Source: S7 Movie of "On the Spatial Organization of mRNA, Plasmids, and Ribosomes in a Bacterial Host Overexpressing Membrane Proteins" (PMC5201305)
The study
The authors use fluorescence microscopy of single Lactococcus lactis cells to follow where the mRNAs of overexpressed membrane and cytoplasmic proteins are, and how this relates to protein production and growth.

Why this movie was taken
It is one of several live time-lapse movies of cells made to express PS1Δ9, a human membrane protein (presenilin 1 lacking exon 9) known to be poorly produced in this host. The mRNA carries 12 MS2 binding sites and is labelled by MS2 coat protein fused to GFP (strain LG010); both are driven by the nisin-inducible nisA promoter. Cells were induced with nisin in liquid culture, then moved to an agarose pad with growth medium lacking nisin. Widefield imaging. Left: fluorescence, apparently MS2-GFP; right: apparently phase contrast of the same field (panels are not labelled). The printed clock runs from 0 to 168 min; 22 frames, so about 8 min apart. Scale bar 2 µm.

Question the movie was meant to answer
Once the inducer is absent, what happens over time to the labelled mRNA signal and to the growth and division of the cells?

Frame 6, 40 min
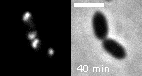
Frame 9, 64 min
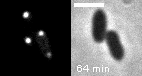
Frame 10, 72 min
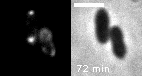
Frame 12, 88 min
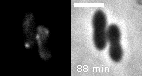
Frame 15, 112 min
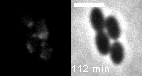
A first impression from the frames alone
Cluster dispersal coincides with the start of division constriction, cell by cell. Seen: the less-labelled daughter loses its compact foci between 64 and 72 min, and its mid-cell waist first shows at 72 min. Its sister keeps foci to 72 min, loses most of them by 80-88 min, and starts to constrict at about 88-96 min. The roughly 8-16 min delay in dispersal is matched by the delay in constriction. Inference: if dispersal simply reported mRNA decay after nisin removal, sisters sharing one cytoplasmic history need not stagger in step with division. Nucleoid segregation or reorganisation before septation could open the DNA-poor caps, or dispersal could release a block to division. The mother at 0 min was constricted with foci intact, so constriction alone is not sufficient. Only one sister pair shows this.

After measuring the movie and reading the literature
RNA clumps break up near cell pinching
In one pair of sister bacteria the RNA clumps break up in the same order in which the cells pinch to divide, but pinching starts no later than the break-up, and a second sister pair in a companion movie shows the opposite order.

The test that this idea needs came out against it: in the only other sister pair that could be checked, dispersal and constriction did not run in the same order. Direct tests (faster imaging of many families, a nucleoid or FtsZ marker, blocked division) cannot be done with these files.

After the inducer is removed, two sister cells keep bright polar mRNA clusters for about an hour, then lose them. The less-labelled sister loses compact signal at 64-72 min (pixel CV 1.37 to 0.67), the other mostly at 72-80 (1.67 to 1.12). The visible waist also deepens first in the less-labelled cell, reaching a width ratio of 0.88 at 72 min against 88 min in its sister. So the order holds in one of one pair.

The waist, however, begins earlier than the first reader saw. In the less-labelled cell the profile turns from bulged to waisted at 48-64 min, before dispersal. In the other it turns between 56 and 80 min. A fit for onset gives 53 min in both. Matching order in one pair is a coin toss.

In S6 the upper daughter disperses first (256-264 min) but forms no steady waist in the next 80 min. The lower one disperses by about 296 min and then narrows, to 0.86 at 320 and 0.78 at 336. Their mother had constricted almost fully with clusters present. In S5 a constricted doublet keeps its clusters for 312 min. Across four dispersing cells, one narrows before dispersal, one before or at it, one after it, and one not at all.

A loose link survives: three of four cells have a waist within about 30 min of dispersal, and the lower S6 daughter elongates faster afterwards. That is what the paper reports: clearing goes with restored growth and division, and weaker clusters clear sooner. In the main movie both cells were already growing before dispersal, which is a small tension with calling clearing a prerequisite for growth.

What causes the stagger is untested. Load is not established, because which sister is lighter depends on the time chosen: S6 halves were equal at 0 min and the main pair nearly equal at 64. Decay is not excluded, because MS2-GFP stays bright and turns uniform once its mRNA is gone.

The nearest other papers opened show polar bodies dissolving as E. coli cells resume growth. What is left as new is the timing in one sister pair, and it does not support a coupling.

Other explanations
1. Dispersal releases a block to constriction (about 0.08). For: 3 of 4 cells have a waist within about 30 min; S6 lower has the right order. Against: B narrows first; the S6 mother constricts with clusters; S6 upper disperses without a steady waist.
2. A division-cycle step breaks up clusters (about 0.06). For: CV peaks at 56 min (B) and 64 (A), as mid-cell flattens. Against: the S6 mother and S5 doublet keep clusters while constricted; both S6 daughters disperse before any steady waist. No nucleoid marker.
3. Lighter load clears first, division independent (about 0.15). For: the less-labelled sister just before dispersal clears first in 2 of 2 pairs; paper Fig 2C links load to outcome between cells. Against: at 0 min the S6 halves were equal (17,344 and 16,215); in the main movie A and B were nearly equal at 64 min (13,524 and 12,482). Load order depends on the chosen time, so load is not established.
4. mRNA decay sets dispersal time, with no link to division (not excluded; concerns how clusters vanish). S1 Text says MS2-GFP signal does not fall when mRNA is lost, it becomes uniform, so B's unchanged or rising total (12,482 to 17,390) does not argue against decay. Small foci in S6 after break-up suggest some release of intact mRNA. Sisters may also differ in decay timing.
5. Focus, splice or display artefact: unlikely; phase stays sharp and sisters are in the same frames.

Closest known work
Nearest: PMC5201305 (opened; source). Same cells; already links cluster clearing to return of growth and division. Left as new: only the frame-level timing in one sister pair, which is not upheld as a coupling.
PMC8858994 (passages opened): in E. coli, polar aggregates dissolve in individual cells as delayed growth restarts. Same logic; protein bodies, stationary phase, arrested cells.
PMC6341109 (passages opened): E. coli polar bodies hold FtsZ and dissolve when growth and division resume. Closest to a released block; those cells are arrested, these were growing.
PMC4123723 (abstract only): nucleoid occlusion sends aggregates to poles; concerns place, not timing.
Searches found no direct match for mRNA cluster loss timed against constriction.

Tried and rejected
Load as the established cause of the stagger: dropped, because load order changes with the time chosen. Unchanged total signal as evidence against decay: dropped after reading that MS2-GFP outlives its mRNA. My first reading that S6 dispersal is followed by no constriction: corrected, since one of the two daughters forms a waist later. Watershed splitting was unstable when cells touched; one script failed and was fixed. A's waist is unusable after 96 min (masks merge). Onset fit did not separate the sisters. S6 upper's single dip to 0.92 at 256 min is a clock-overlay-like ragged profile and not kept next frame. S8 bcaP signal becomes uniform at different times in neighbouring dividing cells: weak evidence, no polar clusters. S3 too short.

